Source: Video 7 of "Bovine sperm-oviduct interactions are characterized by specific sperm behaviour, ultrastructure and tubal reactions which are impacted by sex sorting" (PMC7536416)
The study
The authors co-incubate frozen-thawed bull sperm, either conventional or sex-sorted, with opened pieces of oviduct (ampulla) from slaughtered cows in diestrus. They film sperm in contact with the ciliated lining at 37 °C and compare sperm behaviour and tissue responses.

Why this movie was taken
It is part of the basic description of how sperm behave at the oviduct lining, where the authors classify bound sperm by their angle to the lining and by head and tail movement. The matching figure legend says the sperm is conventional (not sex-sorted); the movie's own legend does not say. It is a single grey-scale transmitted-light view of living tissue through a 40x water-immersion objective, with no fluorescent marker described. The printed clock runs from 0 to 14.966 s, with about 30 distinct images per second. The file repeats images, so some consecutive frames are identical. The time since sperm were added is not given for this clip. No scale bar is visible in the two frames checked.

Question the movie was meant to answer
How do the head and tail of a sperm at the oviduct lining move, if at all, and how is the sperm positioned relative to the lining over time?

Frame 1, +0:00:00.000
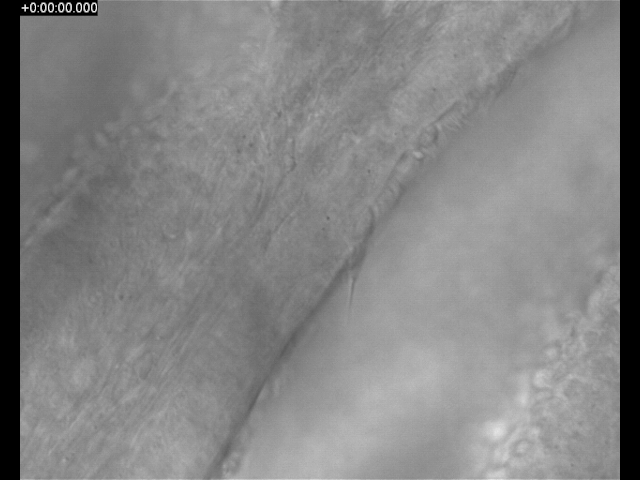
A fold of cow oviduct mucosa faces the fluid of the ampulla, and a sperm appears to be held at its surface. The fold has a fibrous connective-tissue core, seen as streaks running along its length, covered by an epithelium of ciliated and secretory cells. A short fringe along part of the edge is probably cilia, and a second fold lies across the lumen. In living oviduct, ciliary beating moves fluid and the egg complex. Bull sperm are known to bind ciliated cells by the head, through surface proteins that recognise epithelial sugars, while the flagellum stays free. Such binding stores sperm and prolongs their life; release is linked to capacitation and more vigorous, asymmetric beating.

Here one slender, tapering process leaves the epithelial edge and extends into the lumen at an acute angle to the lining. It is most likely a flagellum, with the head at or just within the dark edge, though I cannot resolve the head clearly. Only a short length is sharp, so the rest may be out of focus or blurred by beating. A single frame cannot show whether the sperm is motile or firmly attached. The coming seconds test whether the head stays anchored, pivots or pushes while the tail beats, and whether its angle changes.

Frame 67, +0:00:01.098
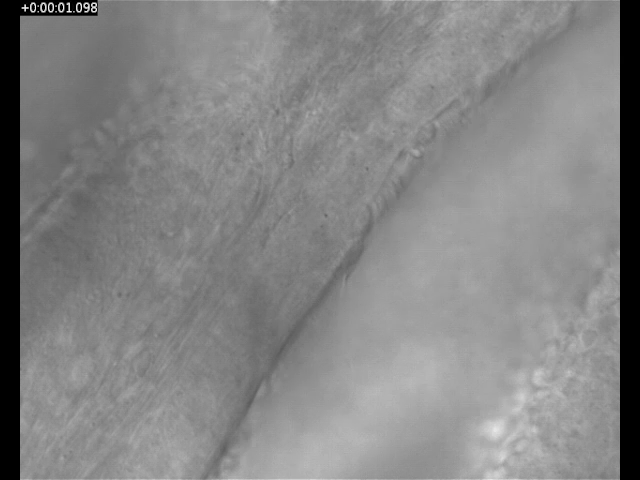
The sperm is alive and tethered: its flagellum beats fast while its base stays at the same place on the epithelium. In just over a second the tail reaches far into the lumen about nine separate times, and between these it lies short against the lining or fades for up to about 0.1 s. The brief stubs are probably a tail bending out of the focal plane, not one that has shortened. Dynein motors sliding the axonemal microtubules would drive these bends, and with the head held, their thrust loads the attachment instead of moving the cell forward.

A dark, lens-shaped body lies along the epithelial edge at the tail's base. At 0.80 s it darkens and tapers straight into the tail, so it is probably the head, held tangentially, although cilia lying over the edge could look similar.

The fringe farther along the fold also changes its lean and sharpness, as beating cilia would. Ciliary strokes could jostle the tail, but in another clip of this study sperm that the authors call immotile are rocked with their tails keeping a nearly fixed arc. Here the tail's curve and reach change from image to image, which fits active beating better.

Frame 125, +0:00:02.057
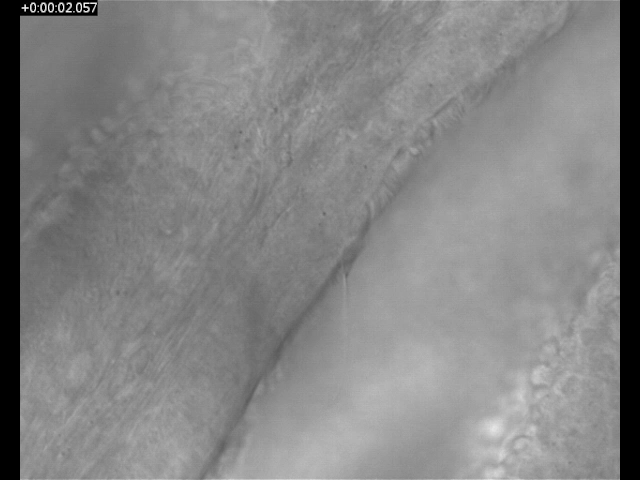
The sperm stays tethered and keeps beating: the attachment holds through another second of swings, with the flagellum leaving the epithelium at the same spot each time. The tail projects far into the lumen about six times. Between projections it is usually still seen as a short length beside the lining, so these are beats with the far part out of focus rather than pauses. The quick returns to full length support a three-dimensional beat.

The dark body at the tail base narrows to a point where the tail begins, and at 1.50 s it again darkens along its length and runs directly into the flagellum. Its changing darkness and outline would fit a sperm head rocking or rolling slightly while held along the edge, as its flattened shape would look different from each side. Whether the tail or the neighbouring cilia rock it cannot be told.

All the tail positions lie on the lumen side, as expected if the head lies against the epithelium. The neighbouring cilia keep changing their lean, so the epithelium is active too, but there is no sign of release.

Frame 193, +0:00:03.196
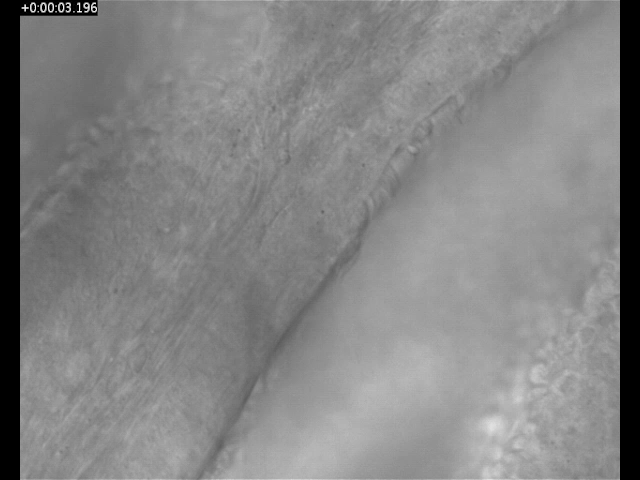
The sperm remains tethered and beats vigorously, sending its tail far into the lumen about nine times in 1.1 s. In the first 0.2 s the tail alternates between long outward positions and a short lean toward the lining, rather than holding one direction. It is hidden beyond its base for no more than about 0.1 s at a time. At the end only faint traces remain, which is one such brief phase; release is unlikely, because the tail has returned from the same site each time.

The dark body at the base turns strikingly dark and narrow at 2.87 and 3.13 s, each time continuous with the tail, and is paler and broader in the images between. This makes it more likely to be the sperm head, rocking or turning about its long axis without leaving its place.

Fluid is flowing past: near 3 s, drifting particles cross the lumen along the lining at about twenty head lengths per second, in the direction the tail points. The sperm is therefore held with its head end upstream. Cilia along the fold, whose strokes probably drive this flow, change their lean while the cell bodies beneath barely shift.

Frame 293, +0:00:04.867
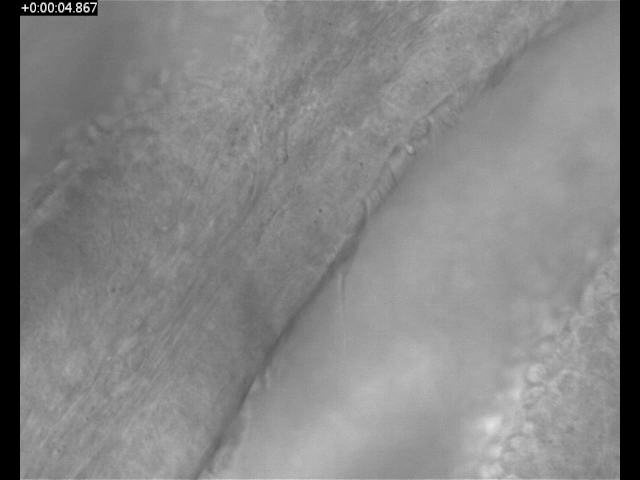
The sperm is still tethered and beating: over 1.7 s the flagellum reaches well into the lumen about thirteen times, and it is never lost beyond its base for longer than about 0.13 s. It alternates between short leans along the lining, faint traces, and long sharp threads at a wider angle. Each return comes from the same site, so out-of-plane bending remains the best explanation for the fading. It now points outward with its far part faint.

The dark body keeps its place along the epithelial edge through all of these positions, and at 4.80 s it darkens and tapers directly into the tail. A persistent body joined to the flagellum fits a head lying tangentially, while its changing outline suggests slight rocking. It is seen both with the tail outward and with it near the lining, so I cannot tie its appearance to one phase of the beat.

The cilia farther along keep changing their lean and spread, with no visible sign that the sperm's beating alters their activity.

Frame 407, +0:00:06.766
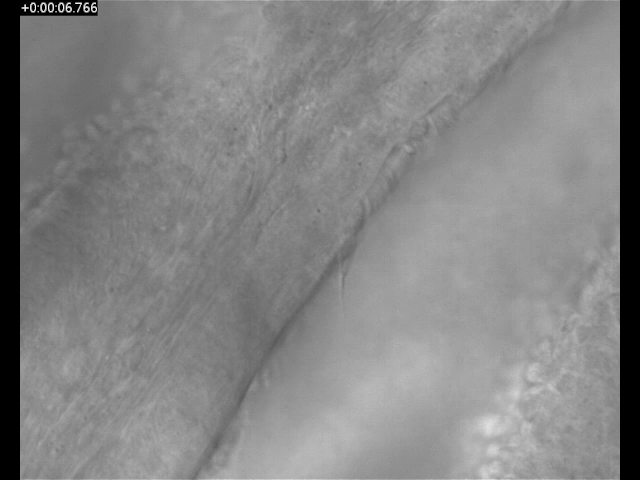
The sperm stays tethered and motile through nearly two more seconds, projecting its flagellum far into the lumen at least fourteen times. The tail stays closer to the lining than in the previous interval, in about half of the images where its far part is clear, but it does not pause: beyond its base it is lost for no longer than about 0.13 s. At 5.93 s it is long and points outward, and by 6.00 s it has taken on a curved, partly doubled-back course. Such a quick change of curvature along the tail fits dynein-driven bending waves rather than a stiff tail being pushed to and fro.

The tail's near end can be followed to the tip of the dark body on the edge, which again changes between a dark streak and a paler lens. This fits a flattened head rocking in place, although a bent tuft of cilia is still possible.

Surface detail on the opposite fold flickers while its cells stay in place, probably from beating cilia there too. There is no sign of release.

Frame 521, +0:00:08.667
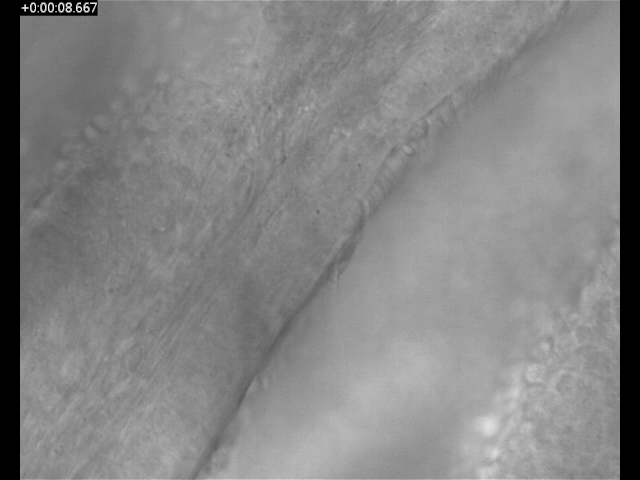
The sperm stays tethered and beating, and its flagellum is in view more than before: its far part can be followed in about four images out of five, with about sixteen long projections in 1.9 s. The far part is never missing for more than about 0.1 s, so the tail's leans toward the lining are single strokes among many, not a gradual approach. Now only a short stub is sharp, with a faint line continuing into the lumen, which supports a full-length tail partly out of focus.

The dark body stays along the edge and meets the tail base whether the tail is long or short, as a head held tangentially would.

From 7.4 to 7.7 s a particle sweeps along the lumen at about seventeen head lengths per second, in the direction the tail points, and passes within the tail's reach. The sperm thus holds against a steady current with its head end upstream and its tail trailing downstream. Cilia on this fold and surface detail on the opposite one keep flickering; their beating probably drives that current.

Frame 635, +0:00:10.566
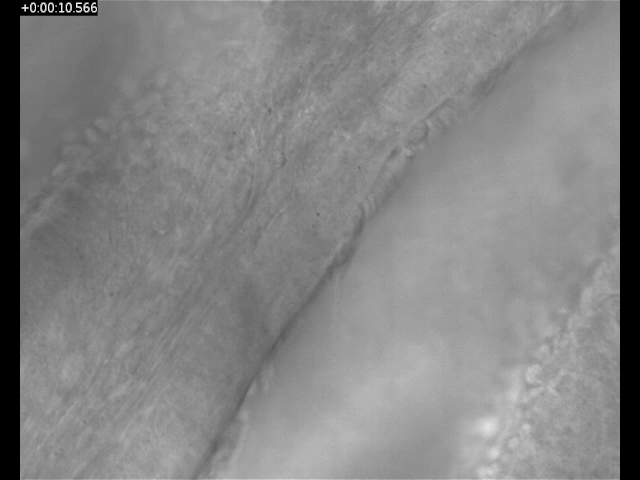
The sperm remains tethered and motile, now for more than ten seconds, with about fifteen long projections of its flagellum in this interval. The tail swings from nearly along the lining to about 40° away from it, the same range as before. The held head probably limits the beat to this sector, together with the epithelium on one side and the flow, and the sperm does not turn progressively along the lining. The tail now points outward as a faint, broad line, probably out of focus or blurred by movement.

The tail's near end meets the tip of the dark body in both long and short positions. The body's outline flickers but its place does not change, which favours a head rocking within its attachment over one sliding along the surface. Overlapping cilia could still add to the flicker.

Two more particles drift by between 9.3 and 9.9 s, again along the lining in the direction the tail points, at about twenty head lengths per second. Cilia along the fold keep changing their lean over nearly stationary cells. Neither this flow, nor the ciliary strokes, nor the sperm's own thrust has visibly shifted the attachment site.

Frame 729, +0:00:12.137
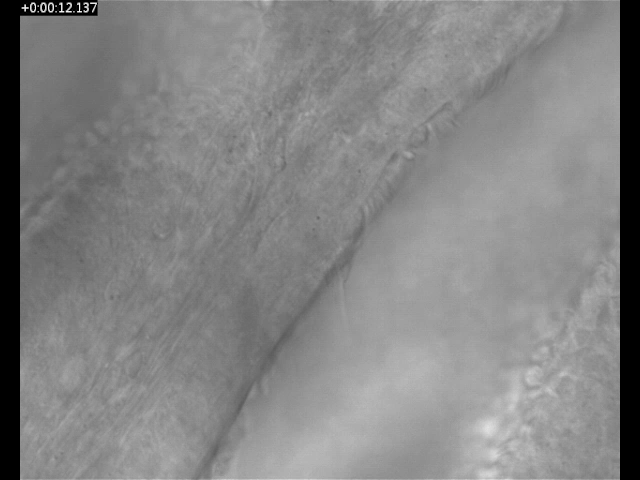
The sperm stays tethered and its flagellum keeps beating, with no sign that the attachment is weakening after twelve seconds. The tail is less exposed than in the last few seconds: between 10.8 and 11.2 s no projection reaches far in sharp focus, yet its near part can be seen in most images and keeps changing direction, so beating has not paused. Full projections then resume, about ten in all, ending with a long, thin thread at roughly 40° to the epithelium. At 11.53 s the tail is reduced to a dark dot at its base, probably a flagellum seen nearly end-on, which supports bending toward or away from the viewer.

At 11.23 s the dark body turns dark and narrow and tapers directly into a long tail. In the current view it is paler and its outer margin runs to the tail base at a slight angle. Both views fit a flattened head rocking in place, though cilia lying over it could contribute.

Several groups of cilia along the edge change their lean while the cells beneath stay in place, so the sperm remains held within an actively beating epithelium.

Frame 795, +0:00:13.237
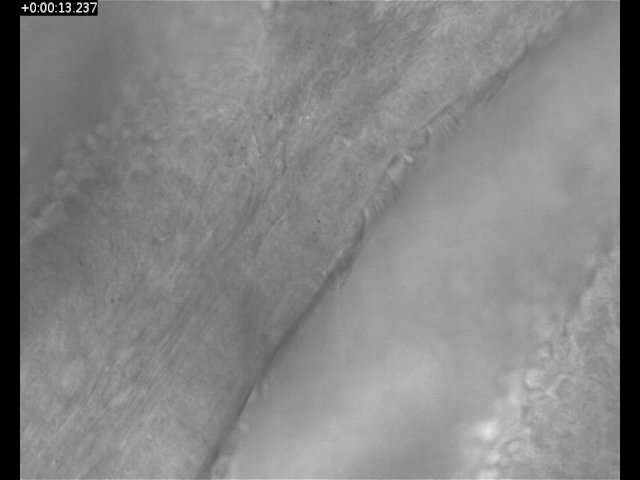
The sperm remains tethered and beats as vigorously as at any time so far: the flagellum makes about eleven long projections in 1.1 s, and its far part is never lost for more than about 0.1 s. The tail again sweeps between nearly parallel to the lining and about 40° away from it. It is now a faint, straight line into the lumen, probably because most of it is out of focus. There is no sign that the beat is failing.

The dark body persists along the edge even when the tail can hardly be seen. A tuft of cilia would be expected to move away with each stroke, so a body that stays put and only flickers fits a held head better, although cilia beating over it may cause part of the flicker.

Nearby cilia alternate between lying over and standing out from the edge, while a rounded cell among them, possibly secretory, stays in place. Ciliary beating therefore continues beside the sperm without visibly dislodging it.

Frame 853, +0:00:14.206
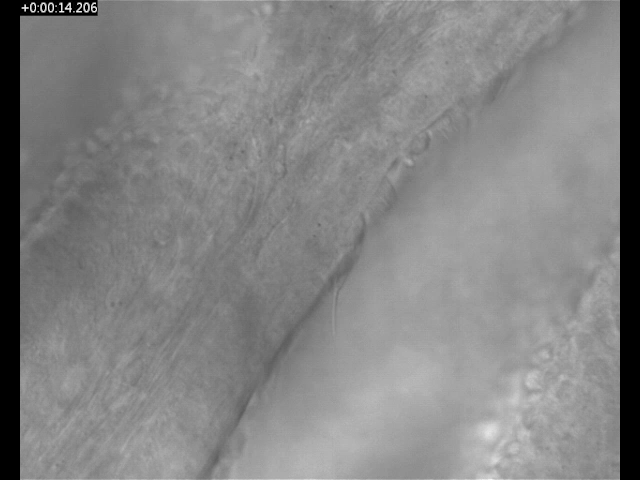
The sperm remains tethered and motile at just over fourteen seconds, although fewer of its beats are clearly in view: about six long projections appear in this second, and the far part of the tail is hidden in about half of the images. No gap exceeds about 0.13 s and each return comes from the same site, so a beat tilted farther out of the focal plane is a likelier explanation than weakening. Near 14 s the tail shows long and sharp twice within 0.07 s, with a short lean toward the lining between. After several more short positions it now points outward with a curve near its base. A bend so close to the anchored end fits active dynein-driven bending better than a tail passively swept by ciliary flow.

At 13.27 s, with the tail close to the lining, and at 14.03 s, with it long, the dark body stands out sharply and runs straight into the flagellum. Appearing at both extremes of the swing, it is most likely the head itself, rocking in place rather than following each swing outward.

Cilia nearby keep changing their lean over stationary cells, and the attachment site has not visibly shifted.

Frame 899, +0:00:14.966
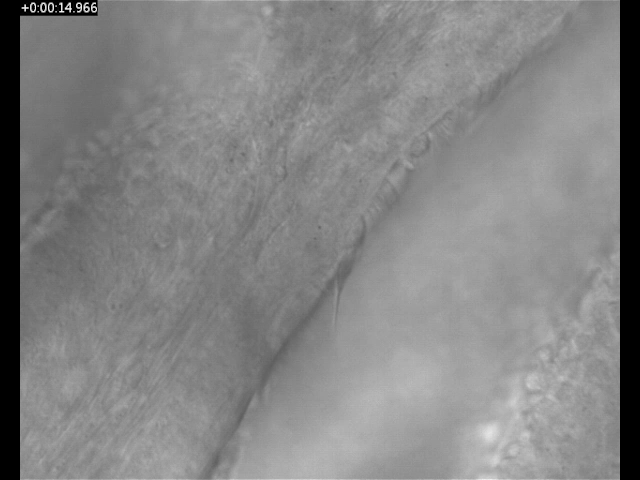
The sperm ends the clip as it began, held at one site on the epithelium with a beating flagellum. In these last 0.8 s the tail makes about seven long projections, separated by short leans against the lining, and its far part is hidden for no more than about 0.13 s. It is now sharp near its base and fades toward its tip, as expected if the far part bends out of focus.

Over 15 s the tail's appearance repeats mainly 11 to 12.5 times per second, between about 10 and 45° from the lining, without visible release or migration. With 30 images per second, a beat of about 18 to 19 per second would look the same. Cilia beside the sperm flicker at about 10 to 13 per second, so frequency alone does not separate tail thrust from ciliary rocking; the changing bends do.

At 14.67 and 14.77 s the dark body again tapers into a long tail. It is most likely the head, lying along the edge and rocking in place, though its outline is never fully clear of the tissue. Nothing here shows whether the sperm is nearing capacitation or release.

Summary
A bull sperm stays held at one site on a fold of living cow oviduct while its flagellum beats, through the whole clip (0 to 14.966 s). Dynein-driven bending of the tail would load the attachment instead of moving the cell. In other work, bull sperm bind by the head to ciliated cells through seminal plasma proteins that recognise epithelial annexins, forming a store [PMC11340796]; the binding molecules are not seen here.

The tail projects far into the lumen seven to eight times per second from start to end, and its far part is never hidden for more than about 0.13 s. Out-of-plane bending best explains the fading. Nearby cilia flicker throughout at roughly 10 to 13 per second, over cells that keep their arrangement. Particles near 3, 7.5 and 9.5 s show fluid streaming along the lining at about seventeen to twenty head lengths per second, in the direction the tail points. The fold shifts slightly as a whole, but the tail base stays within about a tenth of a head length of the same tissue. I saw no release, migration or lasting loss of motility.

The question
The movie answers most of this. The tail swings between about 10 and 45° from the lining (median about 30°), always on the lumen side and without progressive turning. Its appearance repeats mainly at 11 to 12.5 per second, but at 30 images per second a true beat of 18 to 19 would look the same, and free bull sperm have been measured at about 24 to 26 [PMC6199306]. The head is most likely the dark, lens-shaped body at the tail base, lying along the edge. It persists throughout, is as long as sperm heads in the study's other clips (if the magnification matches), and tapers into the tail at 0.80, 2.87, 11.23 and 13.27 s. It changes darkness and outline without leaving its place, as a head rocking or rolling slightly would. Its true angle in depth, and how far it rocks, are not resolved.

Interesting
The study's legend calls this movie hyperactive sperm. The fast, changing bends fit vigorous motility, but asymmetry cannot be judged, because the epithelium blocks one side and much of the tail leaves focus. In other work hyperactivation helps sperm leave the epithelium [PMC11340796]; this sperm stays bound for 15 s. Faster imaging with a calcium reporter would test whether it is hyperactivated, and a longer film whether it later leaves.

The head's rocking could come from the sperm's own thrust or from cilia. In another clip of the study, sperm called immotile are rocked at about 9 per second with tails in a fixed arc, so cilia alone can move a bound sperm. Here the body's state predicts the tail's only very weakly. Confidence is low. Stopping the cilia locally while the sperm beats would separate the two.

The sperm is held with its head end upstream and its tail downstream. Bull sperm swim against flow in microchannels [PMC8387022], so it may have arrived that way, or flow may have turned it after binding. All five tracked particles that crossed the lumen agree on the flow direction, but one sperm cannot show a preference. Mapping many bound sperm against local flow would test it.

